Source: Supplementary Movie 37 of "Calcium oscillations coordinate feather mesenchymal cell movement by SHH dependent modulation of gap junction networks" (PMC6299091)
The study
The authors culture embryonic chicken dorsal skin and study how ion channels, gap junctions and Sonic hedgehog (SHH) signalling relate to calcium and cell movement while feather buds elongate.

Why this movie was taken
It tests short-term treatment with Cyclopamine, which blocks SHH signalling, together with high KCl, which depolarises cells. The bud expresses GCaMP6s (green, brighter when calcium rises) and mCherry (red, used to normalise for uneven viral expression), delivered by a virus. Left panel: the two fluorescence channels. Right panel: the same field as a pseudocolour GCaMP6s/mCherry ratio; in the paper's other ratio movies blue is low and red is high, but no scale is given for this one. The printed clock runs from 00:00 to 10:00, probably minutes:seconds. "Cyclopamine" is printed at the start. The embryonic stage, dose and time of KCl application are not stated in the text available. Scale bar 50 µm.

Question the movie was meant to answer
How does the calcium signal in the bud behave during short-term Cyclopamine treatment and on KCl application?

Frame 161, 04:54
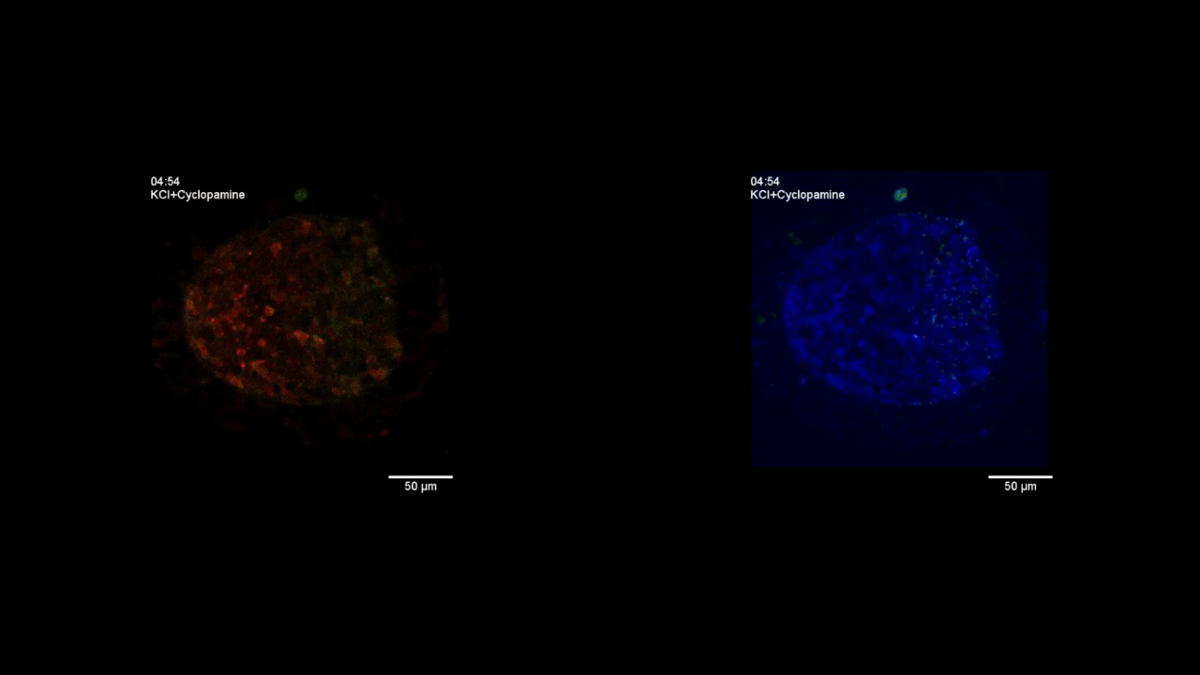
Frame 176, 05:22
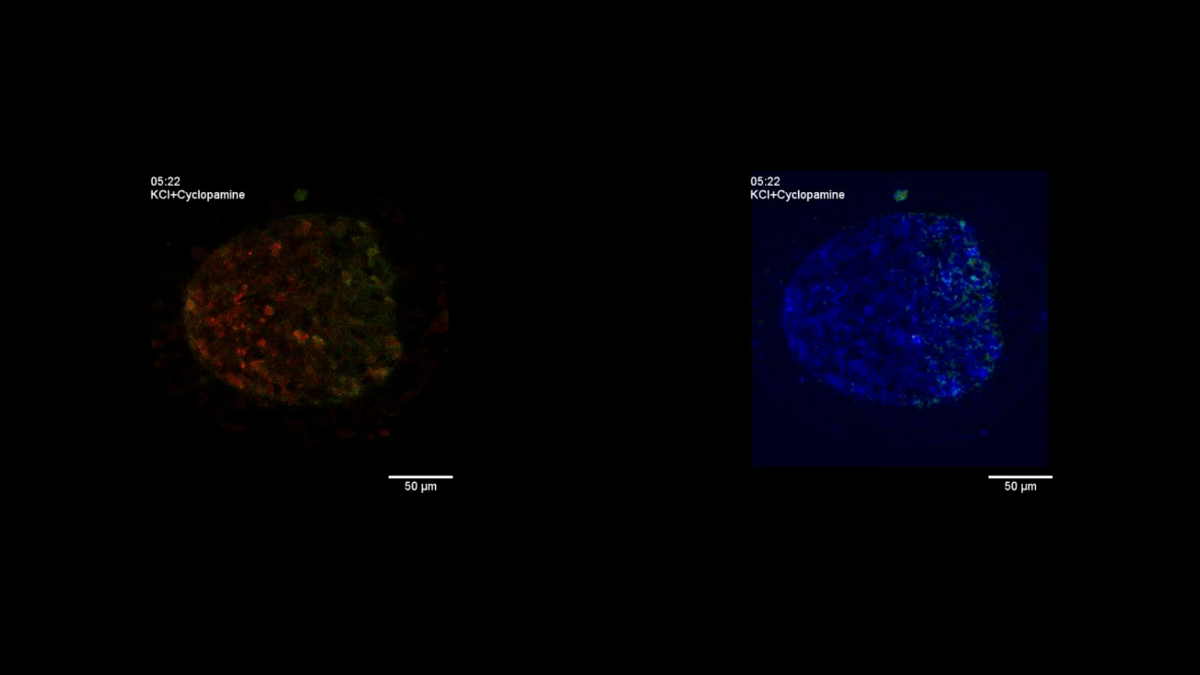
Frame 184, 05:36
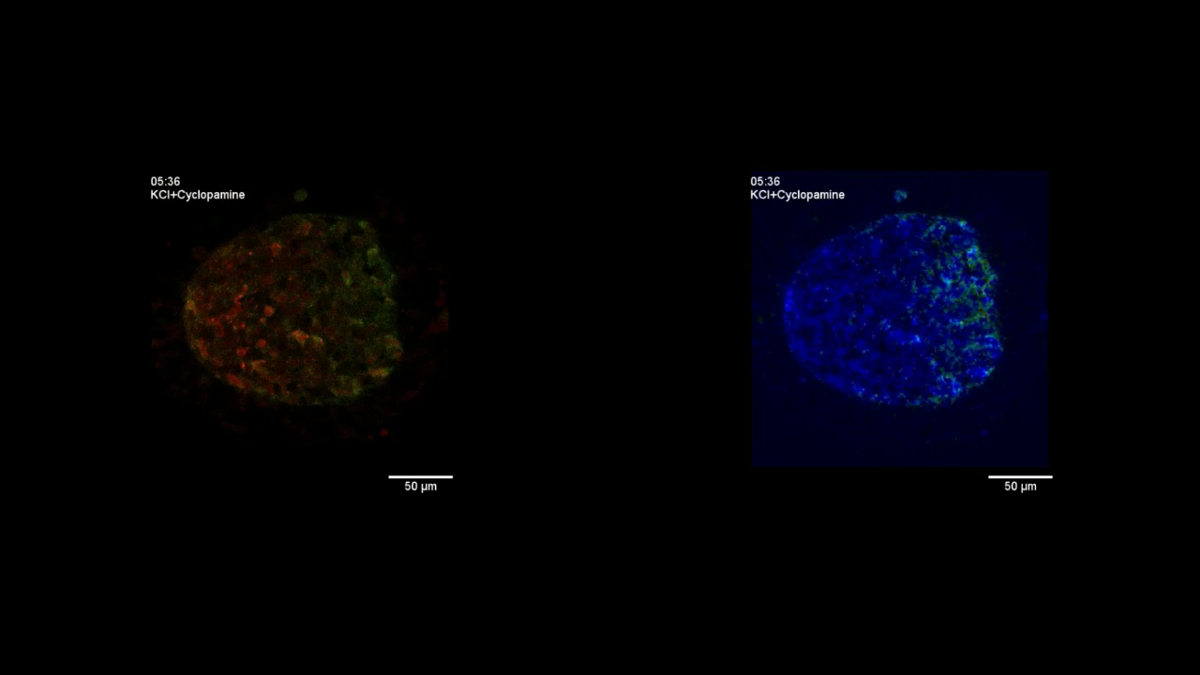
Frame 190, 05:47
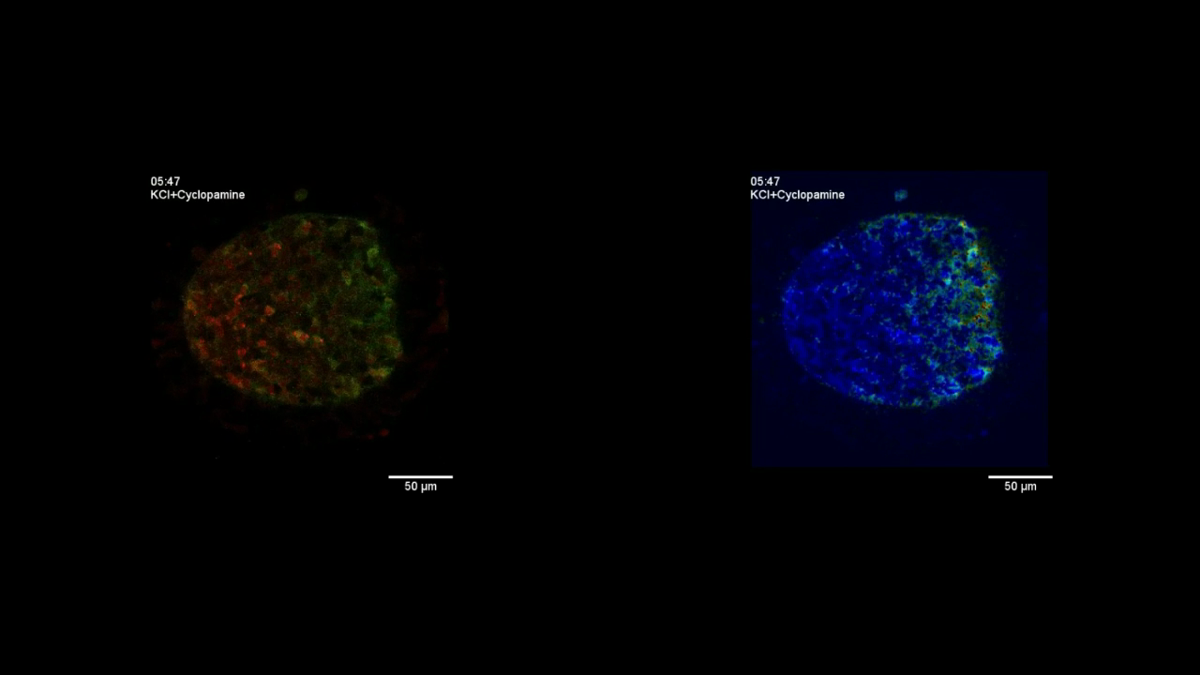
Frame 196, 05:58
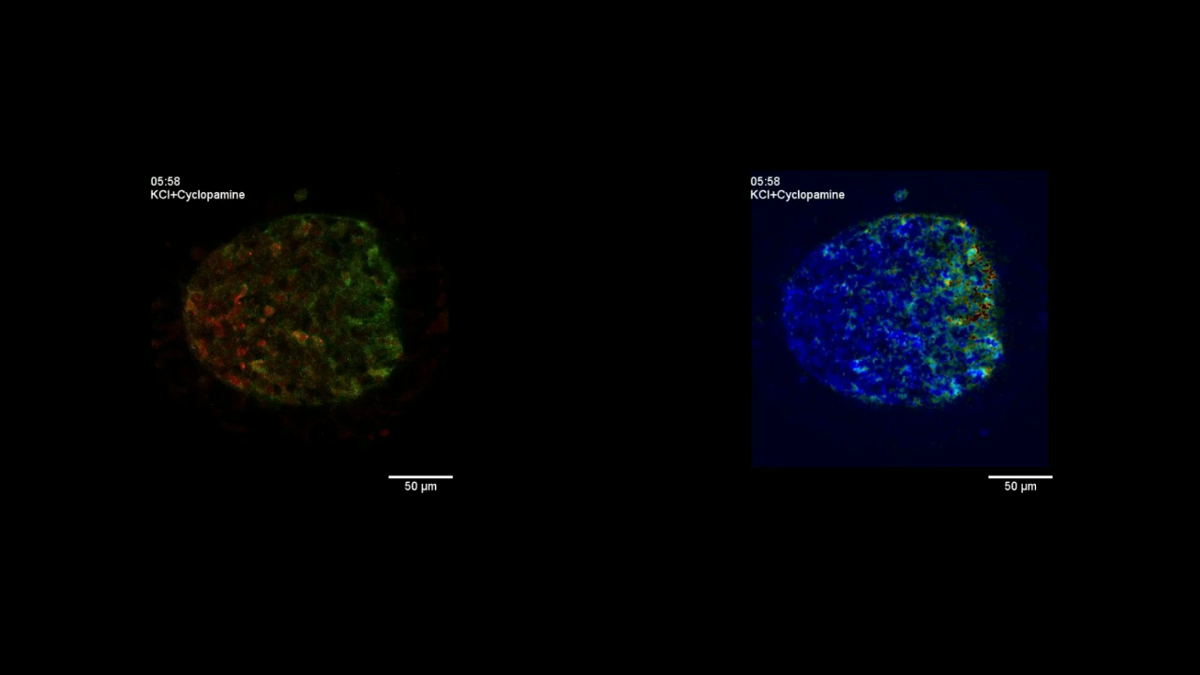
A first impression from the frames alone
Cells outside the bud go quiet while the bud responds to KCl and become active again as it recovers. The notes treat each outside cell as independent, but together they look like a mirror image of the bud. Several show a raised ratio up to 04:18. By 04:35, when the bud starts to rise, the neighbour beyond the lower flank has gone, and by 05:11 only the cell beyond the upper edge is still evident. That cell fades through the bud's peak and is stronger again at 09:49-10:00. The small round cell returns from about 07:30 and is high from 08:20, and faint cells beside the far end reappear between about 08:39 and 10:00. It is known that in cells without voltage-gated calcium channels, depolarisation lowers the driving force for store-operated entry, so calcium can fall. My inference is that the outside cells are a different, non-excitable type, so the same KCl raises calcium in the bud and suppresses it around it. Against this, the small round cell had already fallen by about 03:22, before the bud rose, and had also fallen once before KCl. Movement through focus could remove several thin cells together.

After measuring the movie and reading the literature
Quiet cells around the bud: focus drift likely
Cells around the feather bud do look dimmer while the bud responds to KCl, but only two of seven traced cells clearly fade and come back, both follow a drift in focus that also dims red-only objects, and the brief flashes that stop are too few to show that KCl silences them.

Tests that would settle this, z-stacks, cell typing and a store-operated channel blocker, cannot be run on these movies, and the image of Supp. Fig. 4b could not be opened.

The first reader saw cells around a feather bud fade while the bud filled with calcium after KCl, then return, and proposed that KCl suppresses calcium in non-excitable cells.

Fading exists: all 7 traced outside cells are dimmer in green at 6-7 min, the bud's peak, than at 3-4 min. But only 2 of 7 clearly return, the small round cell and one faint cell by the rounded end; a third is marginal. The upper cell's ratio is lowest at 8.1 min and its green never recovers. The collective mirror image is therefore not there.

Both returning cells follow focus. A red-only object dims and brightens throughout the movie, another moves oppositely, and red inside the bud gives the same time course (rho 0.91). Lateral shift is under a pixel, so I infer axial drift. The round cell's green follows this marker (rho 0.85; 0.98 before KCl), collapsing at 1.2 min without KCl, and its 7.6 min 'return' falls on a focus excursion. The faint cell loses and regains mCherry too, the refuting result the reader named.

Drift is not everything. The round cell's own red follows only moderately (0.51), and its green ends below prediction. ROI 16 and the upper cell lose green while red holds. The neighbour cannot be tested.

The flash silence rests on 4 clusters; an empty window is expected 18-34% of the time. Outside flashes continue under nifedipine+KCl (11 of 22 in the window, 6 from one cell). SAG gives 3 of 6 clean events in the window, though none between 3.2 and 6.96 min. Without blockers, 4 of 17 events fall in the window where about 6 are expected. That neither shows suppression nor excludes a modest one. Movie 5 is also empty, with two flashes in all.

A small residue remains: two Movie 5 cells dip about 20% as the bud rises (not unusual under circular shift), and one SAG cell falls and rebounds (2% of null, chosen post hoc).

The source paper already shows KCl-induced decreases in 42 of 73 dissociated cells and offers the CRAC explanation. A referee raised focal plane as a cause; the authors did not often see the drop in explants. Figure 2 encloses mesenchyme only.

Verdict: fading partly confirmed; mirror image and KCl suppression not supported; focus drift with decline and sparse flashes most likely (about 60%).

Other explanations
1. KCl truly lowers calcium in some outside cells by reducing store-operated entry. FOR: the paper shows KCl-induced decreases in 42/73 dissociated mesenchymal cells; SAG cell green falls 12.3 to 3.8 at the bud peak and rebounds to 22; two Movie 5 cells dip about 20% and recover; ROI 16 and the upper cell lose green with red kept. AGAINST: Movie 5 coefficients are ordinary under circular shift (17% of null as low); the SAG cell (2%) was picked post hoc and its red changes (2.9 to 8.9); the upper cell is out of phase with the bud; flashing persists in nifedipine+KCl. No blocker of store-operated entry was tested on these cells. About 0.2 for at least some cells.
2. Slow rundown or bleaching of outside cells unrelated to KCl or focus. FOR: right edge and ROI 18 decline steadily. AGAINST: does not explain fall-and-return. About 0.12 as the main cause.
3. Bud glare or ratio display hides outside cells. AGAINST: raw green falls, and ring green only changes from 0.7 to 1.1. About 0.05.
4. The bud itself suppresses its surround. No movie isolates this. About 0.03.

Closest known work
PMC6299091 (source, opened) is nearest: KCl-induced calcium decreases in dissociated mesenchymal cells, with the same proposed mechanism. It differs in that these cells are in intact skin, outside the bud and unidentified. PMC5919969 (opened): sporadic single-cell and clustered calcium spikes in mouse epidermal basal cells, about 4 s, and 89 s radial waves; no KCl. PMC4510484 (abstract opening only): rare calcium spikes in Drosophila embryonic epithelium. PMC11161087 (abstract opening only): gap junctions in feather patterning. Five searches showed no report of KCl silencing cells around a bud. Left as new: only an in-tissue version of the known decrease, which these data do not establish.

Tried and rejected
Lateral drift (about 0.7 px or less). Repeated frames (near-identical frames early in the movie do not affect slow traces). Bud glare (small). Bleaching alone (too smooth for fall-and-return). Flash silence as a significant effect (p 0.18-0.34). The first flash count included bud-edge pixels and was replaced by a stricter mask; even so, 7 of 13 SAG events lie at the bud margin. The pooled five-movie count of 18 in the window against 16.8 expected includes these and repeated flashes of one nifedipine cell, so it is not used as strong evidence. Not run: direct z measurement, cell typing, blocker on outside cells, and viewing Supp. Fig. 4b.

